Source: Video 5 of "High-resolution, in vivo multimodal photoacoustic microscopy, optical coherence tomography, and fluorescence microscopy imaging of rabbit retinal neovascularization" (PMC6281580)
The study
The authors built a system combining photoacoustic microscopy (PAM), optical coherence tomography (OCT) and fluorescence microscopy, and used it on the retinas of living, anaesthetised albino and pigmented rabbits, before and after injecting VEGF into the eye to induce new retinal vessels.

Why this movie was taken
It is one of four real-time B-scan movies (OCT and PAM, normal and VEGF-injected eyes). This one is OCT and, from its place in the series, probably a normal eye; the caption does not say so, and the rabbit strain is not given. It is a single cross-section, with depth vertical. No dye is used: brightness reports back-scattered 905 nm light, in false orange. Labels mark the RVs (retinal vessels) layer and the CVs (presumably choroidal vessels) layer. The text gives a 7.2 mm line of 512 pixels at 3.5 frames per second. No clock is printed; many file frames are repeats. Scale bars 400 µm, with different vertical and horizontal scales.

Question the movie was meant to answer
What structure of the retina can be seen in a live OCT cross-section, and how stable is the view over time?

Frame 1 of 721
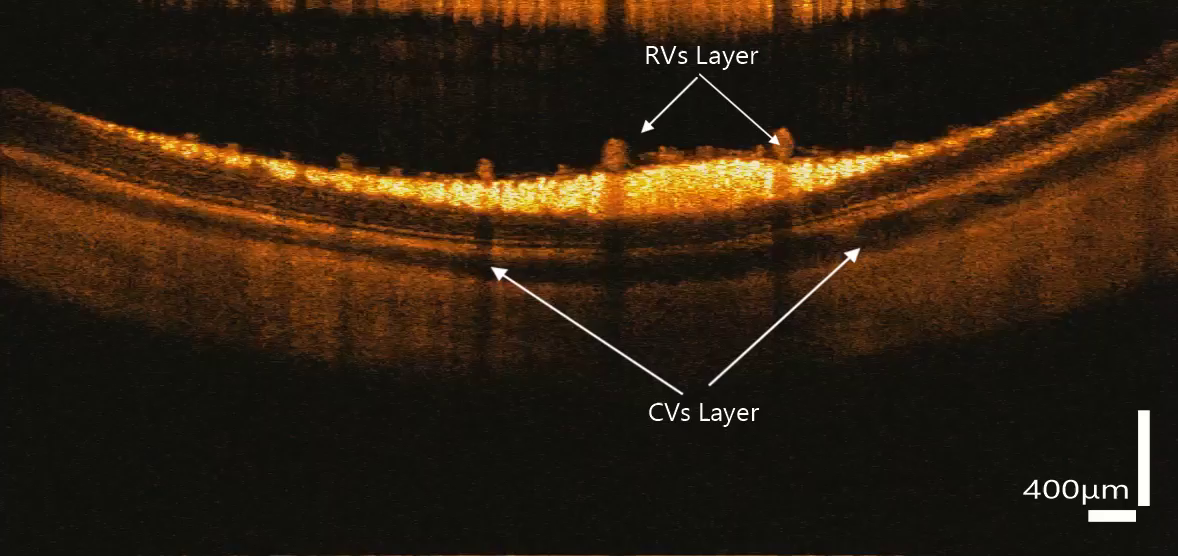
This is a living rabbit retina in cross-section, vitreous above and eye wall below. Ganglion cell axons run along its inner surface toward the optic nerve. In rabbits they are myelinated within the medullary rays, and retinal vessels are largely confined to this strip, lying on the vitreal surface. The thick, strongly scattering inner layer that thins to both sides is therefore probably myelinated axons, since lipid-rich myelin back-scatters strongly. The rest of the rabbit retina is avascular, and the choroid supplies the photoreceptors by diffusion across the retinal pigment epithelium (RPE).

Three larger vessels bulge into the vitreous, and their blood absorbs and scatters the beam, shadowing every layer below. Beneath the axons, weakly scattering bands, probably mostly nuclear layers, alternate with brighter ones. The thin bright outer lines fit the photoreceptor–RPE complex, the dark band under them is where the choroidal vessels are marked, and the diffuse tissue deeper is probably sclera.

The retina looks attached, with continuous layers and no obvious fluid pocket or tuft of new vessels, consistent with a normal eye, though one section cannot exclude disease elsewhere. Repeated scans will test whether this anatomy holds steady against pulse, breathing and eye movement; a single frame cannot show flow.

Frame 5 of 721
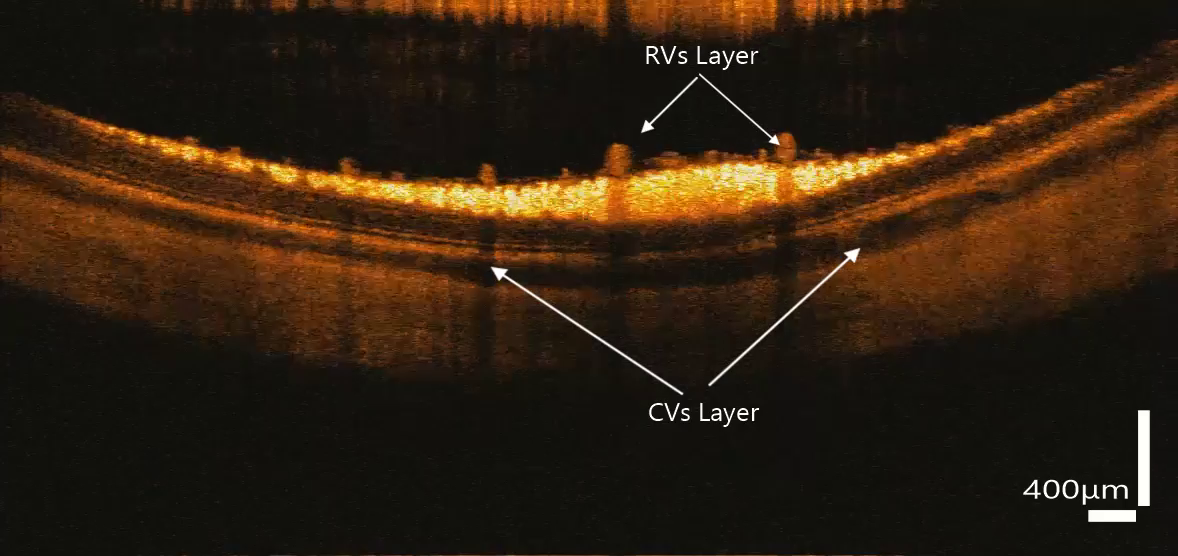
The back of the eye has moved relative to the beam, while the retina itself looks unchanged. All four profiles on the axon surface, with the axon layer and photoreceptor–RPE lines beneath them, sit roughly 15–20 µm deeper and slightly to one side. The far flank beyond the outermost large vessel has instead risen, by up to about 20 µm at its edge. Layer thickness and spacing are preserved everywhere, so this is displacement of the eye wall; choroidal filling or retinal swelling should change the distances between layers. The opposite sense on the far flank fits either a slight tilt or an eye that moves while the beam is still sweeping across it. Heartbeat, breathing and slow eye drift under anaesthesia could each do this, and two positions cannot tell them apart.

The three large vessels keep their calibre as far as can be resolved, and their shadows move with them, supporting absorption and scattering by blood as the cause. The small profiles on the axon surface beside the central vessel change a little in outline. The section has probably slipped to a neighbouring plane, or the speckle has changed as blood cells moved, so this is not evidence of vessel remodelling.

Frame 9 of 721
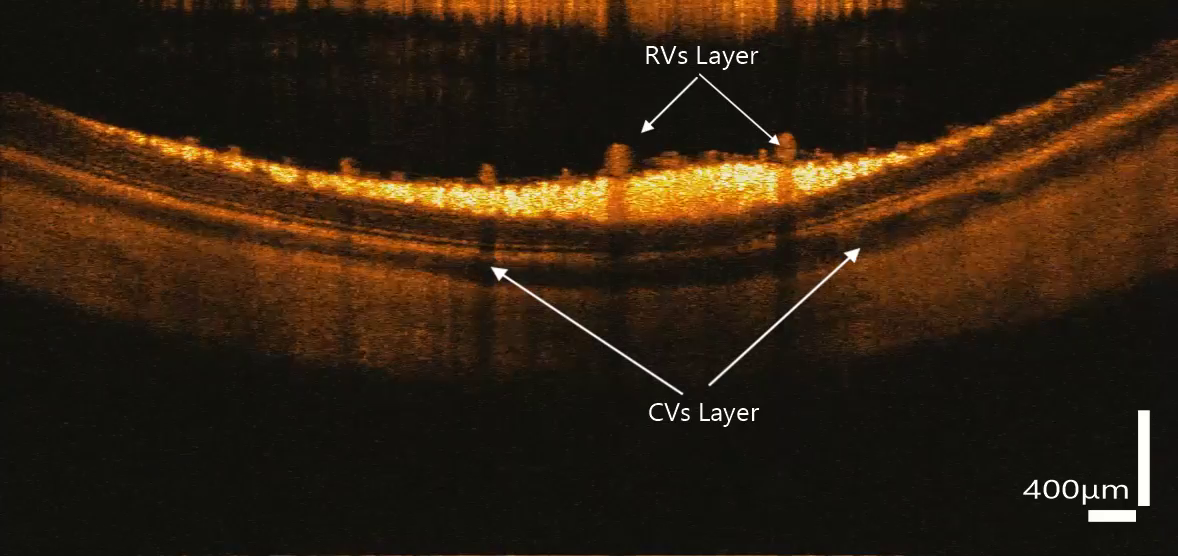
The retina and choroid show no visible change here, and this is probably the same scan repeated rather than a truly still eye. The vessels, axon layer and photoreceptor–RPE lines hold their positions, and even the fine speckle inside the large vessels looks the same. Moving red cells should reshuffle that speckle between separate scans taken a fraction of a second apart, so the match says nothing about whether blood is flowing, or about pulse or breathing.

The held view does show a fourth, smaller profile on the axon surface, farther out than the three large vessels on the side where the axon layer thins. A faint shadow runs from it through the outer retina and into the deeper tissue, so it is probably a smaller vessel, whose shorter path through blood removes less light than the dark-shadowed vessel next to it.

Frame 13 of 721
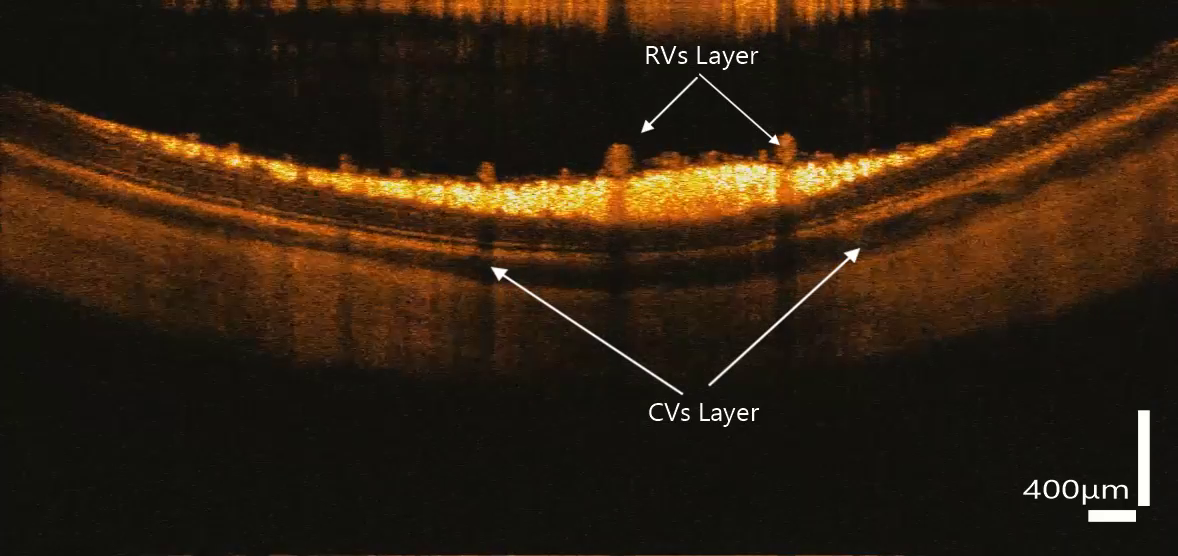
The eye wall has tilted very slightly relative to the beam, with no sign that the tissue itself has changed. The flank with the small fourth vessel rises, by about 10 µm at that vessel and up to about 20 µm at its far edge. The nearest large vessel rises a little, the central one barely moves, and the opposite flank sinks by about 5–10 µm, so the movement grades across the section rather than shifting the eye as a whole. Layer spacing on the rising flank is preserved, which argues against retinal swelling or choroidal filling. A slight eye rotation would do this, but so could motion in depth during the sweep, since the beam reaches the two flanks at different times. The tilt appears in one step and then holds, so this is one new scan, too little to link to pulse or breathing.

The fourth vessel moves with its flank, and its shadow, which follows it, is now clearer through the photoreceptor–RPE lines and deeper tissue. This strengthens the case for a blood-filled vessel, with the section now probably cutting it more squarely.

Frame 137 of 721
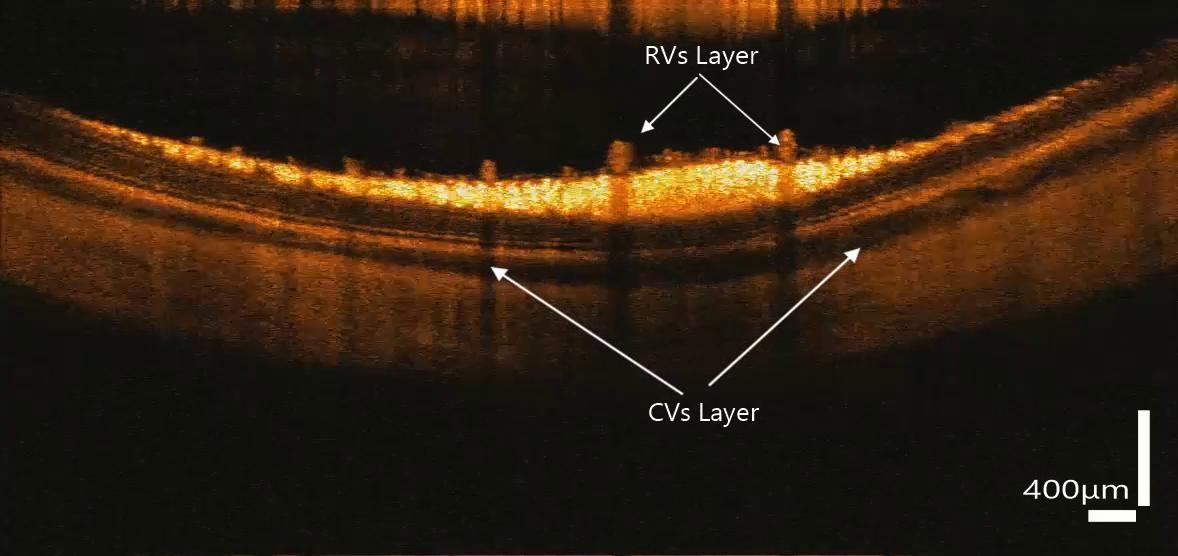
The living eye is both rocking and drifting, while the retina and choroid keep the same architecture. From scan to scan the eye wall bobs in depth by roughly 5–10 µm either way and swings slightly along the section, returning about every two to three scans. This regular return points to a body rhythm, heartbeat or breathing, sampled too sparsely to read its rate directly. Beneath it, all four vessels have moved together by about 25–35 µm along the section toward the flank with the outermost large vessel, and the flank with the fourth vessel has sunk slightly, so the eye is also slowly turning or shifting. Vessel calibres, the taper of the axon layer and the layer spacing do not change, and no gap opens between retina and RPE. Known RPE fluid pumping and tight retinal vessel walls would help maintain this state, but a short view cannot rule out slow leakage or vessel growth, which usually take hours to days.

The fourth vessel still rises from the axon surface with a faint shadow, but its outline is blunter. Its outline tends to alternate between narrow and blunt in step with the rocking, so its clearer look earlier probably depended on where the section cut it. Beyond the outermost large vessel, the dark choroidal band is slightly redrawn, as a neighbouring plane through branching choroidal vessels would show; a change in blood filling is less likely, because the band does not widen consistently.

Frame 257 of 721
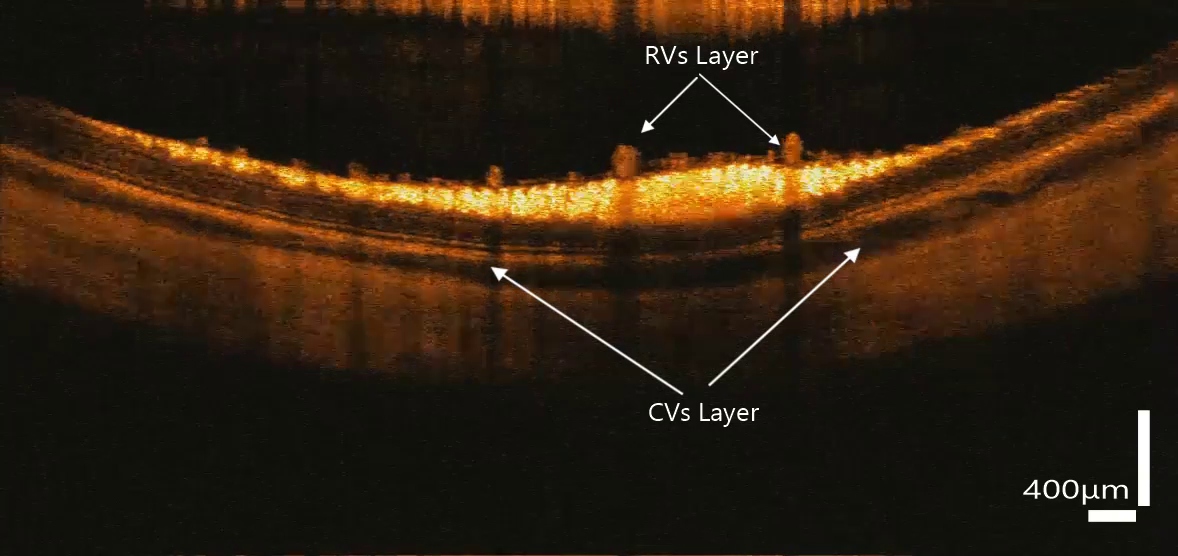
The eye keeps drifting slowly, carrying the retina and choroid with it. All four vessels, with their shadows, now lie roughly 35–45 µm farther along the section toward the flank with the outermost large vessel. Averaged over neighbouring scans, about 20–30 µm of this is steady drift; the rest, and most of the 15–25 µm increase in depth, belongs to the scan-to-scan rocking, which continues. The vessels' spacing is preserved, so the retina was carried along rather than stretched. The drift builds gradually across the whole interval, which suits slow eye or head movement under anaesthesia. The flank with the fourth vessel also goes on sinking slightly relative to the opposite one, so the eye is probably rotating as well as shifting.

The large vessels show no sustained change in calibre, and no new tuft appears on the axon surface. The fourth vessel is again rounder, with a clear deep shadow, supporting the view that its blunter outline came from where the section cut it. Beyond the outermost large vessel, the choroidal texture is gradually redrawn as the eye drifts, which a slow slip into a neighbouring plane would give. The band shows no steady thickening, though blood may still be flowing.

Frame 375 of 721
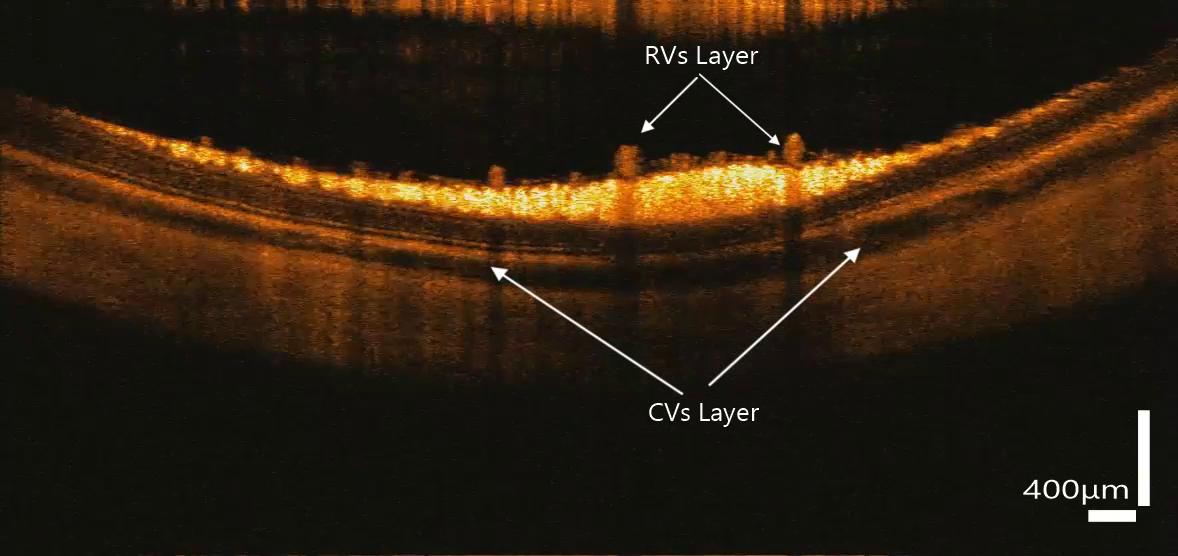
The eye is still drifting in the same direction, but more slowly. Averaged over neighbouring scans, all four vessels lie a further 15–20 µm along the section, with their spacing preserved, while the quick rocking in depth continues on top. A movement that keeps one direction for this long and gradually slows fits a change in eye or head posture better than a breath or a pulse.

On the flank where the axon layer thins, its bright tissue is broken into clumps that recur at the same places in separate scans, despite small shifts of the section. They are probably axon bundles cut across, with the gaps holding glia: Müller cell processes, and also astrocytes, which in rabbits are confined to this myelinated, vascular strip (PMC2694605). Speckle alone is less likely, since the clumps are coarser than the grain and persist.

The fourth vessel's shadow crosses the photoreceptor–RPE lines more clearly, as a section cutting it squarely would give. The choroidal band beyond the outermost large vessel is redrawn without consistent thickening, so neither choroidal swelling nor new vessel growth is evident.

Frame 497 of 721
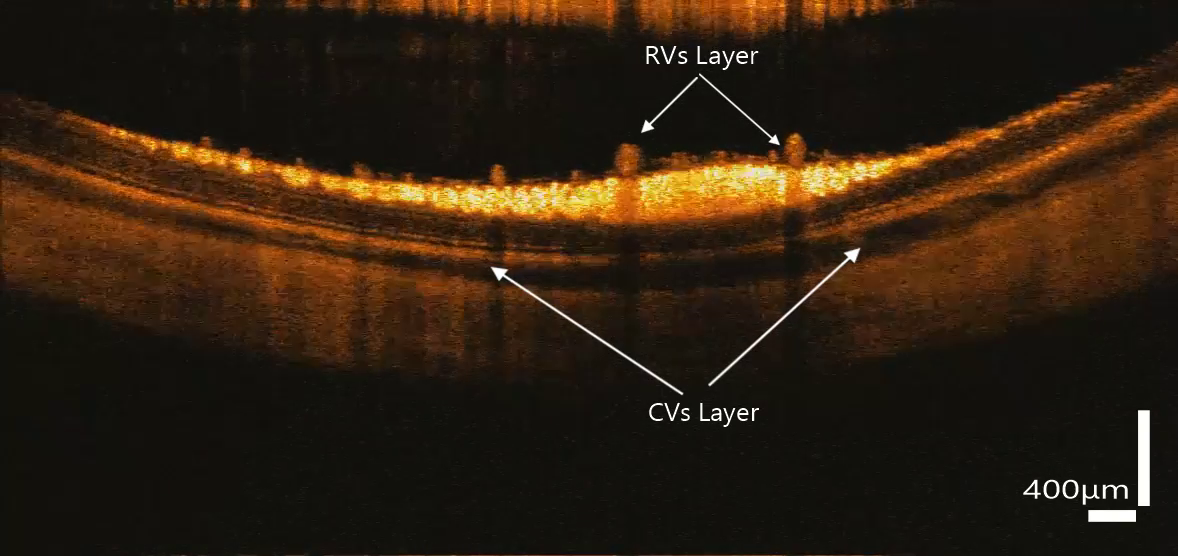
The eye's slow drift has all but stopped. Averaged over neighbouring scans, the vessels have moved only about 10 µm farther along the section, slightly more at the fourth vessel, and the layers keep their spacing. The quick rocking continues unchanged, so the drift and the rocking are separate movements: the first runs down like a posture settling, while the second keeps its rhythm.

On the flank where the axon layer thins, several small caps on the axon surface recur from scan to scan, and the one next to the fourth vessel, on its outer side, has a faint shadow in the deeper tissue. They are probably small branches of the retinal vessels riding on the axon bundles, whose clumped pattern also persists. Their recurrence makes fresh sprouting unlikely, though growth would be too slow to see here.

Beneath this flank, the dark choroidal band runs as an elongated segment that has kept much the same darkness and thickness, and nothing above it is pushed up. It probably holds choroidal vessels running partly along the section, with no sign of congestion or emptying.

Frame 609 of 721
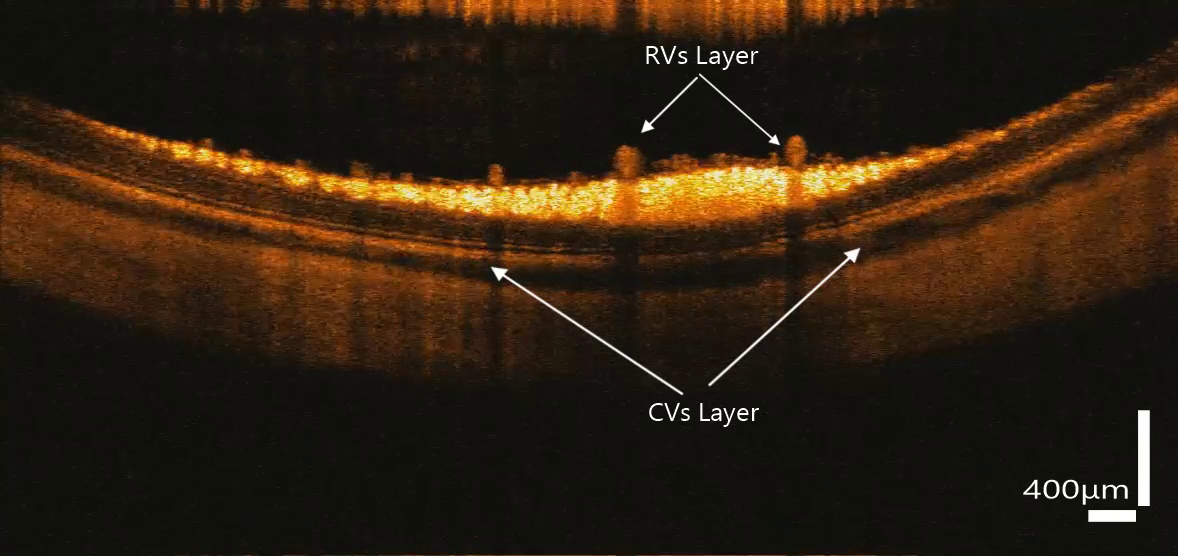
The retina and choroid hold their structure, and the eye has not resumed its forward drift; if anything the fourth vessel has begun to slip back by a few micrometres. The vessels otherwise lie within about 5–10 µm of their last average positions along the section. The scan-to-scan rocking goes on at the same rhythm, moving the axon layer and photoreceptor–RPE lines together without changing the distance between them. No swelling, lifting of the retina or new tuft is evident.

On the flank where the axon layer thins, the clumped axon bundles and small surface caps persist. The fourth vessel is blunter again and its shadow fainter, and such changes tend to keep time with the rocking. That favours motion moving the section on and off the vessel, although a pulse in the vessel itself would share the same rhythm.

Beneath this flank, the elongated dark choroidal segment is unchanged within the variation between scans, so there is no sign of a filling change. The fine line just inside the bright photoreceptor–RPE band remains continuous between vessel shadows, probably a photoreceptor boundary such as the external limiting membrane or inner–outer segment junction, suggesting an orderly outer retina.

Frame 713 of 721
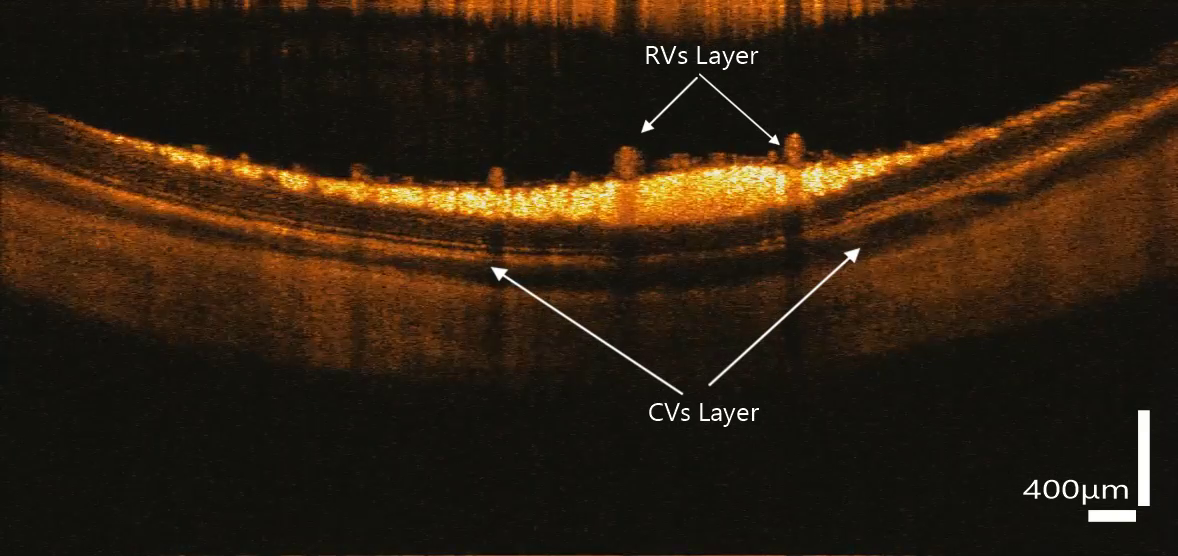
The retina and choroid end the sequence as they began in architecture, though not in exact position, and no lasting change in the tissue is visible. The three large vessels lie within about 10–15 µm of their last positions along the section and keep their shadows, while the fourth has slipped back by a similar amount. The flank carrying it now lies about 35 µm deeper than at the start, while the opposite flank is at nearly its original depth, so the eye has slowly tilted. The axon bundles keep their clumped pattern, and the spacing from axon layer to photoreceptor–RPE lines is unchanged to within a micrometre where it can be followed on both flanks.

The fourth vessel stands out again, with a darker shadow in the deep tissue. Its repeated switching between blunt and distinct tends to follow the rocking of the eye, which argues against growth or permanent closure. A section slipping across it explains this best, though pulsatile calibre changes are possible.

Beyond the outermost large vessel, a dark lens-shaped profile in the choroid is clear in this scan. It has been present throughout with little lasting change in darkness, and the RPE above is not lifted, so it is probably a choroidal vessel cut obliquely rather than fluid or congestion. Stable structure fits a normal eye, but cannot prove it or show whether blood is flowing.

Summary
The rabbit retina lies attached over its choroid. A strongly scattering inner layer, probably myelinated ganglion cell axons, carries three large vessels and a smaller fourth on its vitreal surface. Their blood shadows everything below. Rabbit retinal vessels are known to be restricted to the myelinated strip (PMC2694605), so the choroid must nourish the photoreceptors across the RPE.

The living eye moved in two ways, but its tissue kept its structure. First, it drifted smoothly from the first frames until about frame 480, carrying all four vessels together by roughly 70–100 µm along the section (the 7.2 mm line and the printed bar give different lateral scales), then nearly stopped. The flank with the fourth vessel also sank by about 35 µm, so the eye tilted. In the kymograph the drift looks like a later, faster event only because the central vessel then leaves the sampled line; the axons brighten there because its shadow leaves them, not because myelin changes. Second, the eye rocked rhythmically throughout, by about 5–10 µm either way in depth. No swelling, detachment, tuft or clear lasting calibre change appeared by frame 713. Repeated file frames (about 120 distinct scans) prevent exact timing in seconds.

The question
The movie answers the structural part clearly and the stability part quite well. A live section resolves surface vessels, the axon layer, alternating inner bands, thin photoreceptor–RPE lines, the dark choroidal vessel band and probable sclera (frames 1, 257 and 713). On both flanks the distance from axon layer to photoreceptor–RPE lines holds to within about a micrometre, so the motion is of the whole eye wall. Slippage across the section redraws the fourth vessel and choroidal details. The probable VEGF-eye OCT movie (Video 7) shows a mound of tissue over the axon layer that is absent here, which supports a normal eye without proving it. The movie cannot show flow or exclude slow leakage or growth.

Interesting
First, the rocking is regular. It repeats every 2.3 scans in both halves of the movie, and its phase shifts steadily across the section, as expected if the beam sweeps across a moving eye. If the sweep fills most of each scan, the true rate is about 0.56 cycles per scan, near 118 per minute at the stated 3.5 scans per second; other aliases are possible. Rabbits under ketamine with or without xylazine had heart rates of roughly 150–220 and, near peak depth, about 20–40 breaths per minute (PMC12702160), so the heartbeat is the better candidate and ordinary breathing less likely. Confidence is low to moderate, because the scan rate cannot be checked in the file. Recording ECG and respiration with timestamped scans, and changing the ventilation rate, would test it.

Second, the thinning flank carries persistent bright clumps in the axon layer, with small surface caps. These probably are axon bundles separated by glia, with small vessels riding on them. The companion photoacoustic movie (Video 6) shows absorbing spots whose spacing matches the four vessels to within about 50 µm, with smaller spots near several caps. If it is the same section, this favours blood inside both. Confidence is moderate for each. Volumetric OCT matched to myelin and glial staining would test the bundles, and co-registered photoacoustic or OCT angiography the caps.

Third, a dark lens-shaped choroidal profile beyond the outermost large vessel persists throughout, while the choroidal texture around it is slowly redrawn between about frames 120 and 270, as the eye drifts. The RPE above is not lifted. It is probably an obliquely cut vessel, with moderate confidence, and the redrawing is probably slippage of the section; altered filling is less likely. Motion-tracked volumes, indocyanine green angiography and OCT angiography would separate these.

